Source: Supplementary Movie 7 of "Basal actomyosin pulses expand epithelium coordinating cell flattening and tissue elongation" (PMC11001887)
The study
The authors film the follicular epithelium, the cell layer that surrounds the oocyte in Drosophila egg chambers, in dissected egg chambers during late oogenesis (about stages 10B to 12). They ask how these cells change shape while the oocyte grows, and what actomyosin, Rac1, Rho1 and focal adhesions do in it.

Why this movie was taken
It is one of a set comparing a wild-type epithelium with genetically altered ones. Here Paxillin, a focal adhesion protein, is overexpressed in the follicle cells (label PAX OE) to enhance focal adhesions. The cells are viewed at their basal side by live confocal imaging. Left panel: E-cadherin-GFP, marking cell outlines (grey). Middle: LifeAct-RFP, marking F-actin, including basal stress fibres (grey). Right: merge, E-cadherin green and LifeAct red. In the first frame an arrow runs from P (posterior) to A (anterior). The printed clock is in minutes, 0' to 120', over 25 frames (about 5 min apart if evenly spaced). Scale bar 10 µm.

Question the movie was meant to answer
With Paxillin overexpressed, how do the outlines, size and position of the follicle cells and their basal F-actin change over time, and where in the tissue?

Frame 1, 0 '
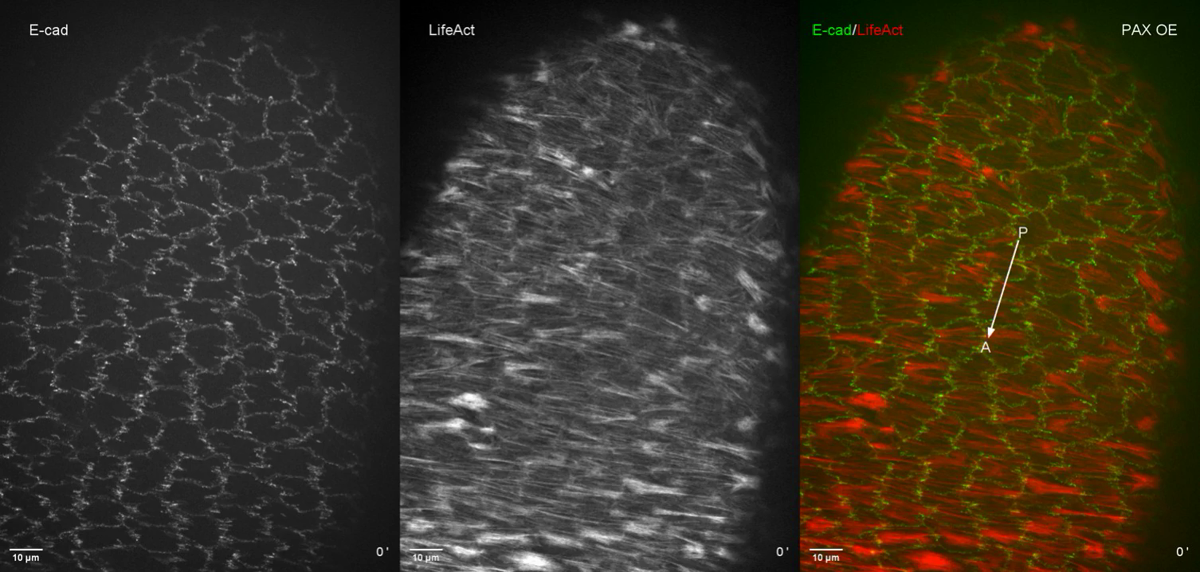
The follicle cells form a one-cell-thick sleeve around the growing oocyte, with their basal sides gripping the surrounding basement membrane. There, integrin adhesions containing Paxillin anchor actin stress fibres. From other work on the stages leading up to this movie (9 to 10B), the fibres lie across the egg's long axis and pulse with myosin, and this circumferential tension acts like a corset that favours elongation [PMC5399299, PMC7961075]. Extra Paxillin there raised basal Rho1 activity and strengthened the myosin pulses [PMC5399299]. As nurse cells later empty into the oocyte, the epithelium must stretch without tearing, so the movie tests whether firmer grip changes how the cells contract, spread or move.

At the start the sheet is intact: E-cadherin traces a closed network of polygonal cells with ragged, punctate borders, perhaps slack or interdigitated membrane that could later be drawn out. The cells are alike along the axis, roughly 11 µm along it by 15 µm around the egg. LifeAct shows fibres already aligned mostly perpendicular to the P–A arrow, so the tissue is planar polarised. The fibres are denser and more parallel toward the anterior, finer and less ordered near the posterior pole. Scattered cells carry much thicker bundles than their neighbours, probably because they are at different contractile phases, though uneven expression could also explain it.

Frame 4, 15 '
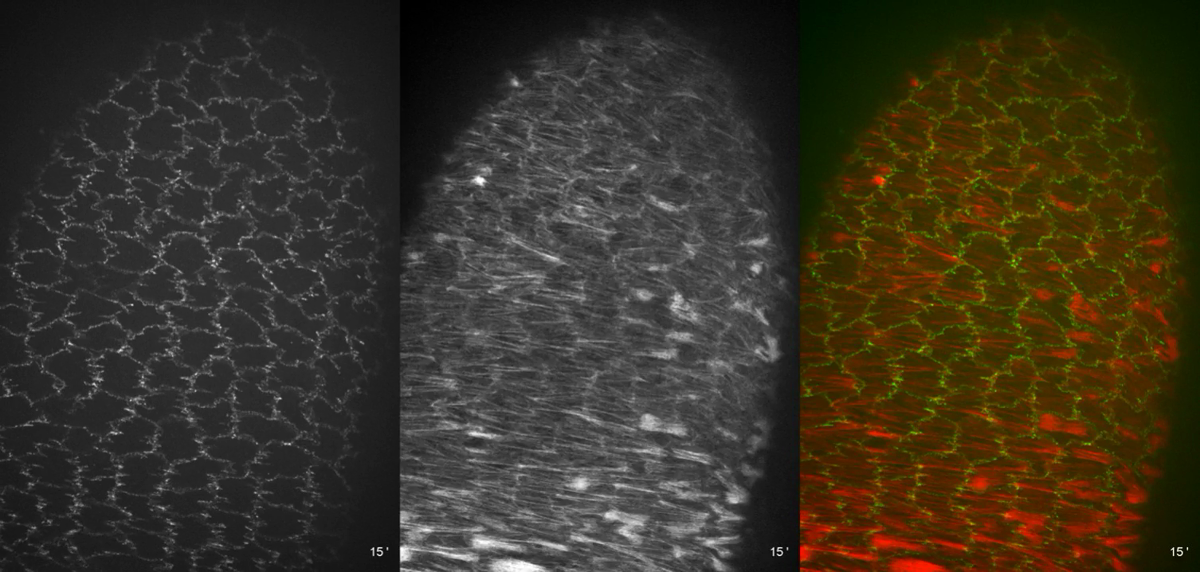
Individual follicle cells are remodelling their basal actin within minutes while the sheet keeps its overall organisation. The thick bundles in cells on one flank at the start have faded by 15', while cells on the opposite flank now carry compact, bright fibre clusters. Stable differences in LifeAct expression cannot easily explain this turnover, so it favours the earlier idea of unsynchronised assembly and contraction cycles, probably driven by Rho1 and myosin. Extra Paxillin evidently does not freeze the fibres. Myosin is not labelled, however, so contraction itself remains inferred.

At 5', posterior and mid-body cells briefly show cortical outlines instead of fibres, but transverse order returns over the next ten minutes, so this most likely reflects a focal plane just above the basal surface, not fibre loss. The transverse alignment and stronger anterior fibres persist. E-cadherin still joins the cells into a continuous network, with no clear lasting change in cell size or tissue position. Borders facing the fibre ends remain jagged, perhaps because the bundles tug on them locally.

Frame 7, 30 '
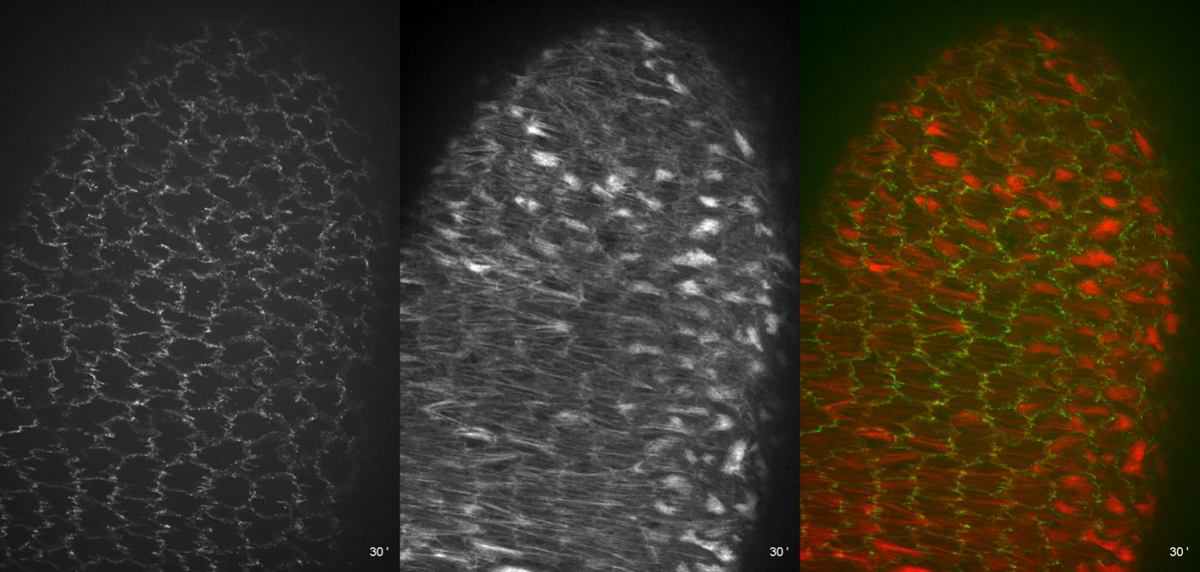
Many follicle cells near the posterior pole and along one flank are now gathering basal F-actin into compact patches, so the cell-by-cell cycling has become a regional response. A few posterior cells brighten by 20'. By 25' patches are widespread, and at 30' they still occupy this domain, though individual ones have faded or been replaced. Most are shorter than the cell that holds them and sit within its E-cadherin outline, which fits local contraction of stress fibres, probably by myosin, better than uniform extra polymerisation.

Toward the anterior the thickest bundles have thinned, leaving fine, still transverse fibres, so the initial anterior bias in strong F-actin no longer holds. Extra Paxillin may stabilise adhesions enough to sustain high tension, but without a control here that is a guess. On the curved flank, oblique sectioning may exaggerate the patches.

E-cadherin borders stay connected and look more crooked among the posterior cells, perhaps pulled inward. Posterior cells keep their size, but mid-body and anterior cells followed through this interval lose about 7% of their outlined area on average. Anteriorly the sheet narrows around the egg while lengthening slightly along it, as tightening transverse fibres would do, although the change is small beside the scatter between cells.

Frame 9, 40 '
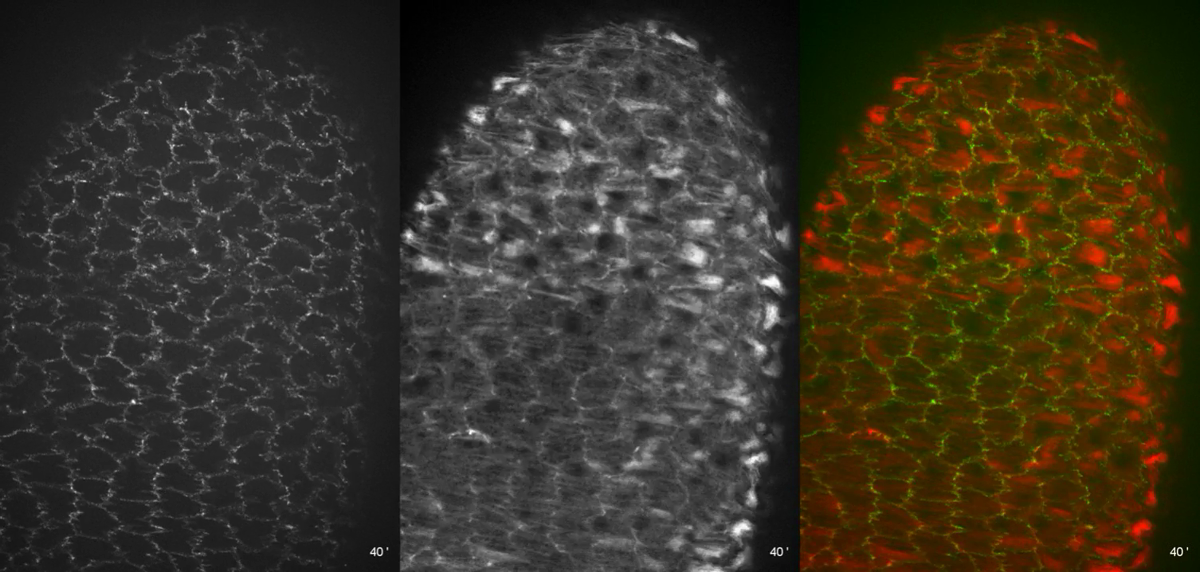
The follicle cells keep gathering basal F-actin at the posterior and along the flanks. At 35' the posterior patches are broader and more numerous, including a large paired cluster near one shoulder of the egg chamber. By 40' that cluster has faded, while patches on the opposite side remain bright, so individual cells still cycle within a domain that stays active.

The sudden thinning of fibres in the middle and anterior at 40' is probably not disassembly. LifeAct there now outlines cell cortices around dark, roundish interiors, perhaps nuclei, and the E-cadherin borders look smoother, all of which fits a slightly deeper optical section. The brightest actin lies along the rim, where such a section would still cut the curved basal surface, so its prominence there may be partly geometric.

The cells remain joined, with no visible gaps. Their apparently rounder outlines cannot yet be read as relaxation or spreading, since a different level of the cells is being sampled.

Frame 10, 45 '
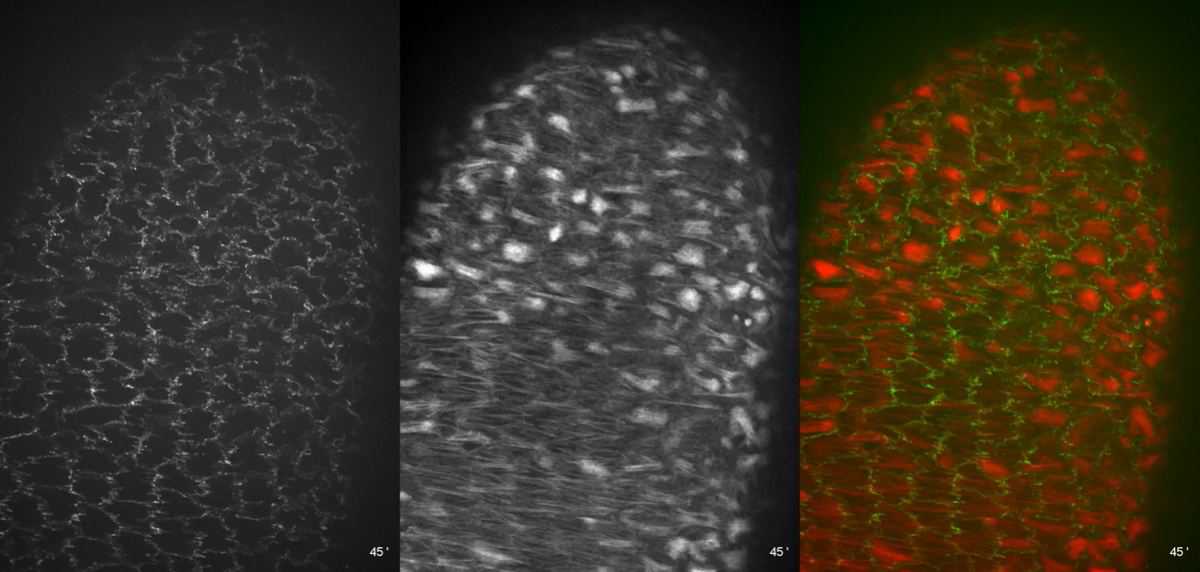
The follicle cells still hold two basal actin states side by side. In the middle and anterior, LifeAct again shows dense, fine fibres running across the P–A axis, with only a few cells carrying a short bright bundle. Toward the posterior and along both flanks, many cells hold compact, blocky patches. Rebuilding so many aligned fibres in five minutes is unlikely, and the E-cadherin borders have turned ragged again too, so this supports the view that 40' sampled a deeper level and the corset was never dismantled.

Patches now also stand out well inside the rim, where the basal surface is seen more nearly face-on, so the posterior and flank bias is not just oblique sectioning. Their compact shape suggests bundles shortened by myosin, perhaps sustained by Paxillin-reinforced anchorage, though neither is shown directly. E-cadherin contacts look crumpled around many patch-bearing cells, yet the network stays continuous. With the basal level back in view, the sheet can be compared with its start: it is modestly smaller in the mid-body and anterior, where followed cells have lost roughly 5% and 15% of their outlined area, while posterior ones have changed little. That is consistent with a slow net contraction beneath the faster actin changes, although crumpled borders make single outlines uncertain.

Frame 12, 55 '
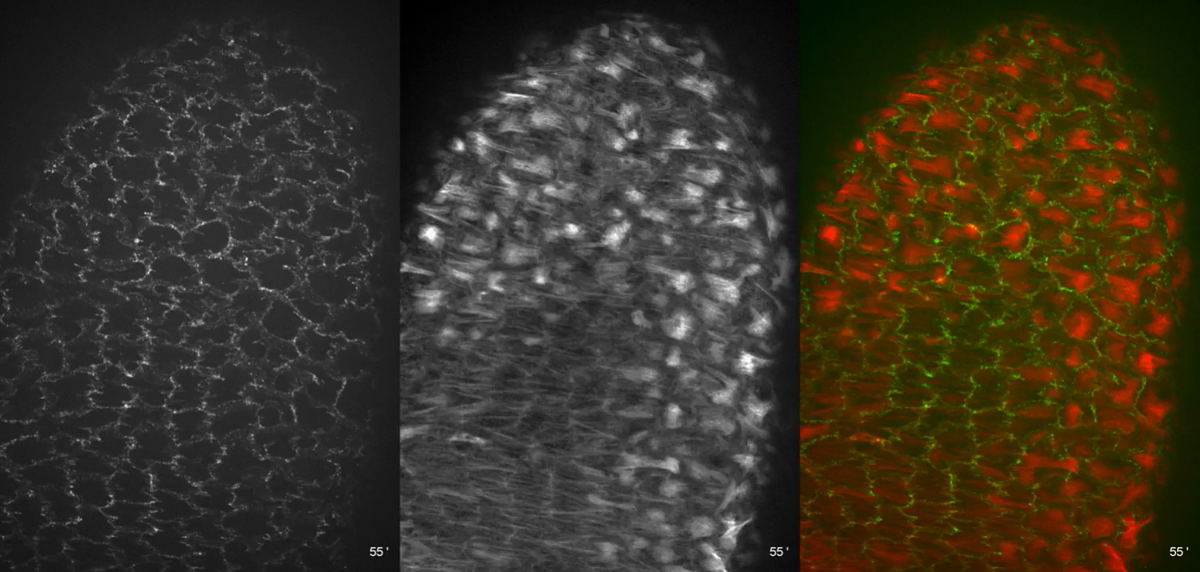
The posterior and flank follicle cells are widening their basal actin arrays rather than just adding more compact knots. At 45' many patches were small and blocky; by 55' more of the posterior cells carry broad ones, several resolving into side-by-side fibres with frayed, brush-like ends. This qualifies my earlier reading of the patches as simply shortened bundles: some look like whole fibre arrays, perhaps partly relaxing or recruiting new filaments at reinforced adhesions. Individual patches still turn over, since the small bright trio at 45' does not persist as such, while the active domain now forms a nearly continuous band down one flank.

The middle and anterior cells keep fine transverse fibres, though faint cortical outlines and dimmer actin in the centre suggest a slightly deeper section there. E-cadherin outlines rounder, more open cells in the posterior half, some apparently enlarged. Because basal fibres stay visible around many of them, local spreading is possible, but tilt or focus could contribute. The junctional network remains continuous.

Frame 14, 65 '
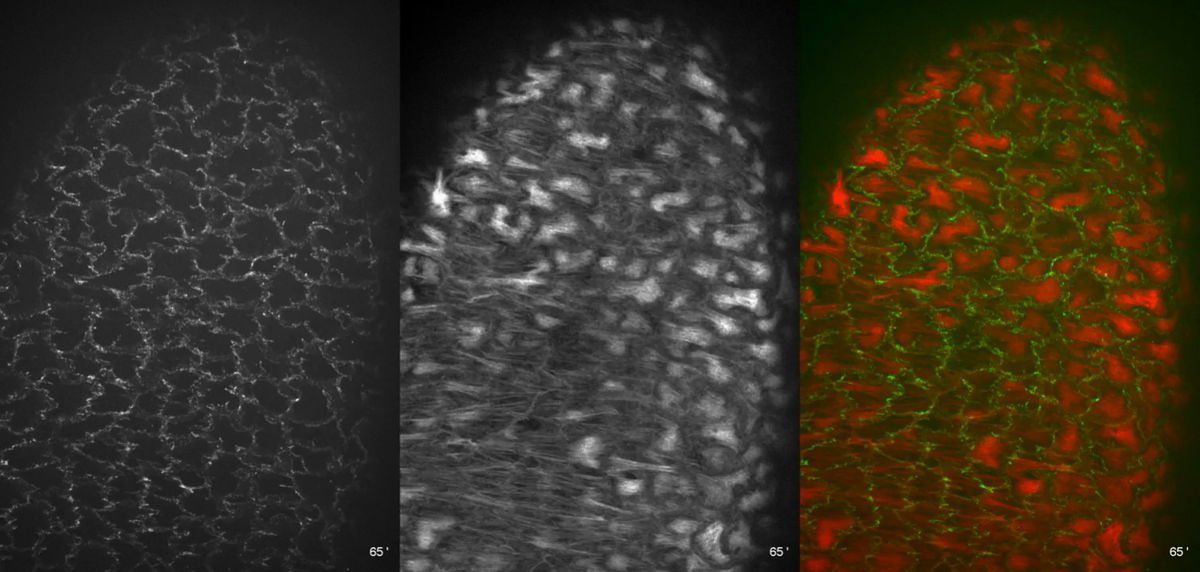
The posterior follicle cells are starting to spread while they still reorganise their basal actin out of phase. The posterior third of the sheet stretches by about 8% in area between 55' and 65', mostly along the P–A axis, and the mid-body by roughly half that, while the anterior shortens slightly along the axis. Mid-body cells also slide about 2–3 µm toward the anterior as the posterior pole stays put, so the expansion probably pushes or carries the sheet forward.

Isolated bright patches now sit in several middle and anterior cells that held only fine fibres at 55', while neighbouring cells keep long transverse bundles, now coarser and more separated. The fibres there are as well aligned as before, so the anterior corset is not loosening.

Many posterior patches have lost their brush-like ends and become smooth bars, hooks or crescents. One C-shaped array near a flank was already present at 60' and keeps its form at 65', so some arrays outlast a single interval even as others vanish. Bent shapes suggest fibres pulled together while still anchored at a few sites, possibly Paxillin-reinforced ones, though adhesions are not labelled. E-cadherin borders are still ragged, without gaps, so the cells may have slack membrane left to draw out.

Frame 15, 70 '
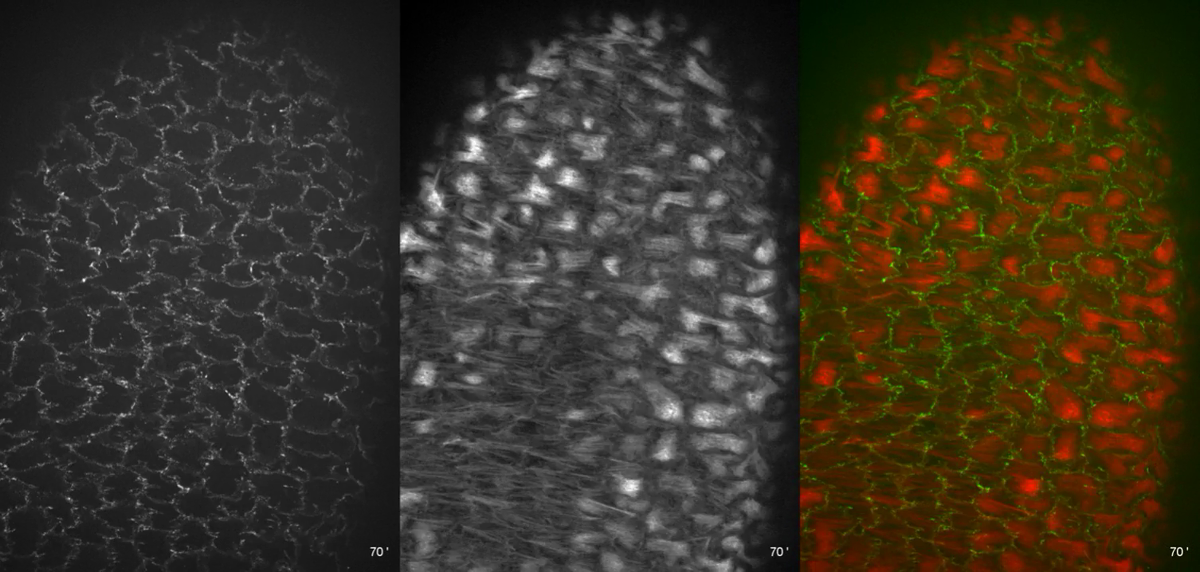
The flank follicle cells are rebuilding broader basal actin arrays while other cells stay compact, so neighbours remain in different phases of the cycle. By 70', a cluster of large patches with visible parallel fibres stands out on one flank toward the anterior, where patches at 65' were smaller or hook-shaped. Nearby arrays have flared ends and a narrow waist, as expected if fibres held at both ends are drawn together between them, probably by myosin, although some could be patches of two adjoining cells. On the opposite flank, many arrays remain short and blocky.

In the middle and anterior, several isolated patches from 65' have faded, one persists, and fine transverse fibres again dominate, so entry into the patchy state is reversible there.

E-cadherin contacts remain continuous. Posterior outlines look more open, and the posterior third stretches by a further 5% or so in these five minutes, again chiefly along the P–A axis, with the mid-body close behind. The spreading is therefore continuing rather than flickering. It proceeds while posterior cells still carry bright actin blocks, so the cells need not dismantle them to begin to expand.

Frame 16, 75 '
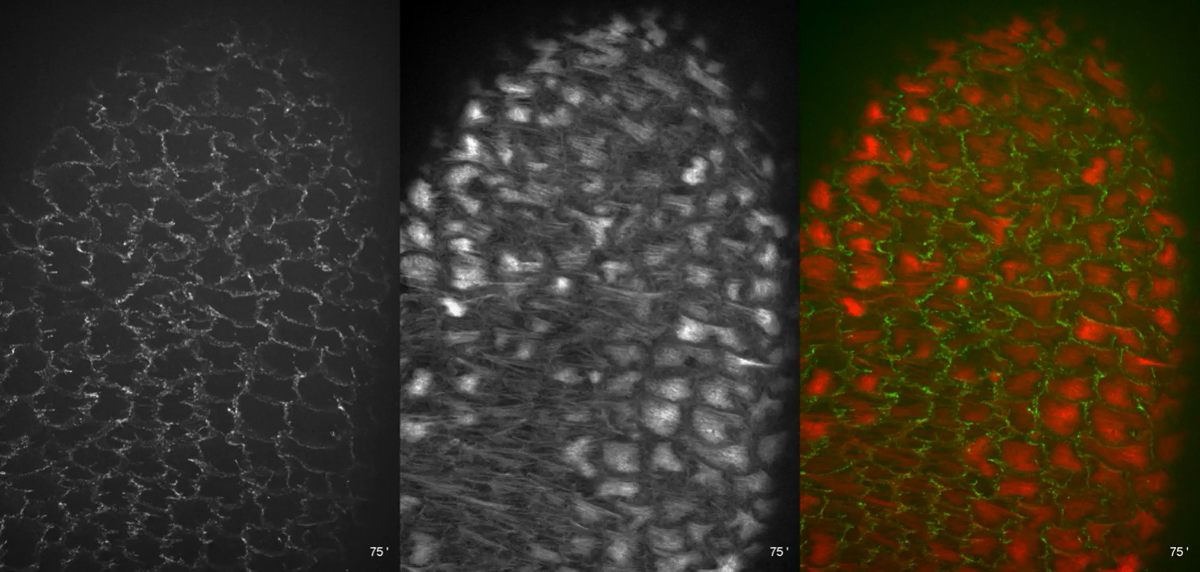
The follicle cells shift their strongest basal actin toward the flanks, while posterior cells away from the rim let theirs down. Several compact patches that were bright there at 70' have given way by 75' to fainter, parallel transverse fibres, with only isolated bright clusters left or newly formed. One flank gains stout patches near its rim, so assembly and loss are both complete within about five minutes, even with extra Paxillin.

On the opposite flank, toward the anterior, bars and waisted arrays have become broad, rounded, finely speckled patches filling much of each cell. The waists I attributed to contraction were therefore short-lived. These arrays may be spreading as tension falls, or reorganising into a less aligned meshwork; a slightly different level through the curved surface could also blur the fibres.

Fine transverse fibres still span the anterior cells farther from that flank. E-cadherin contacts remain continuous. Posterior cells keep expanding, the sheet there lengthening by about 5% along the P–A axis in this interval, and followed cells are about a quarter larger than at 65'. The mid-body and anterior sheet slides about 2 µm toward the anterior while the pole stays nearly still, which is stretching between them and not just movement of the whole chamber.

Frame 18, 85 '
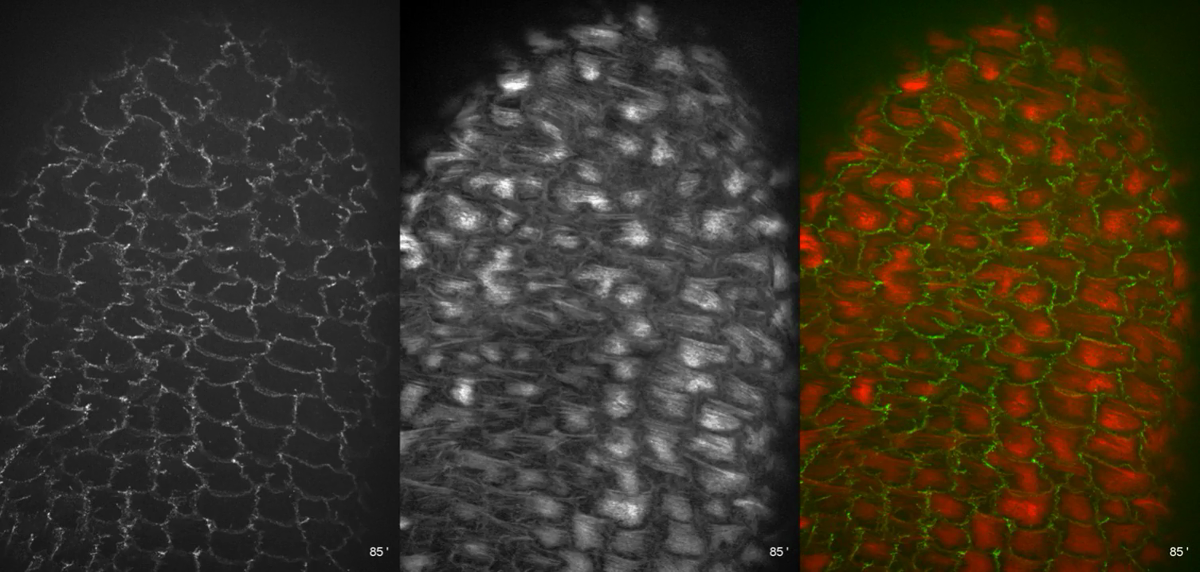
The follicle cells are carrying the patchy basal state inward from the anterior flank, shrinking the zone of continuous fine fibres, while the posterior cells go on spreading. By 85', a row of middle and anterior cells holds distinct patches where actin was mostly faint at 75'. The sheet has slid about 3–4 µm toward the anterior but only 1–2 µm sideways, far less than the width newly filled with patches, so these cells were probably recruited rather than carried in from the flank. Fine transverse fibres persist mainly toward the opposite anterior side.

On the first flank, the rounded, speckled arrays resolve into broad blocks of parallel fibres at 80' and 85', which weakens my idea that they were becoming an unaligned meshwork. On the opposite flank, compact actin gives way to striated arrays in several cells, and one bright knot at 80' becomes a broader curved array by 85', consistent with relaxation or filament recruitment.

E-cadherin traces smoother, more open outlines at both 80' and 85', especially posteriorly, while basal fibres stay sharply visible. Followed posterior cells grow by nearly a fifth over these ten minutes. Ragged borders thus smooth as the cells enlarge, as if slack membrane were being drawn out.

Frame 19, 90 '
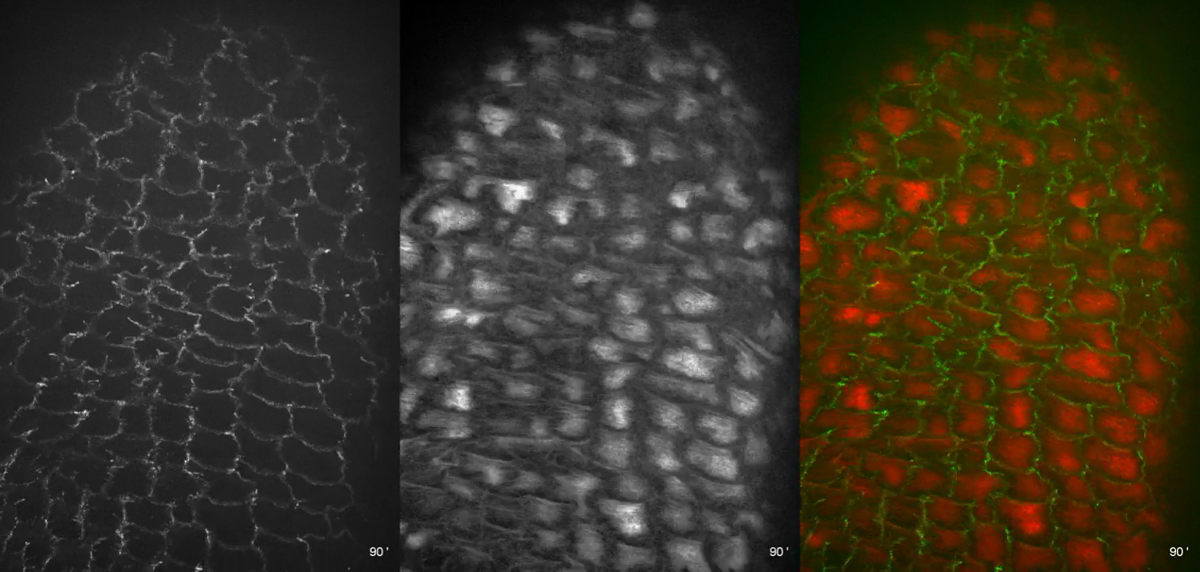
The follicle cells continue their unsynchronised actin changes over a stable pattern: several posterior and mid-body arrays strengthen while neighbours fade. Near one posterior shoulder, a modest cluster at 85' becomes a broad, intense patch by 90'. Across the tissue, a faint striated array condenses into a bright patch, whereas two nearby patches dim. Further anterior on the first side, a bent array becomes more compact. Such opposite changes within five minutes suggest local assembly and contraction, probably myosin-driven, rather than a tissue-wide wave of actin.

Along the opposite anterior flank, rows of broad patches keep their order and move with their cells, about 2 µm toward the anterior, so this regional state outlasts individual pulses. Patches also become distinct among the fine transverse fibres on the other anterior side.

Posterior cells keep spreading: the sheet there lengthens by about 5% along the P–A axis in this interval, while the mid-body hardly changes and its cells are now visibly short along the axis and wide around the egg. E-cadherin outlines remain continuous, smooth and open, especially posteriorly. The unequal stretching cannot come from bodily drift, and it suggests that posterior cells yield first while mid-body cells resist or are pressed from behind.

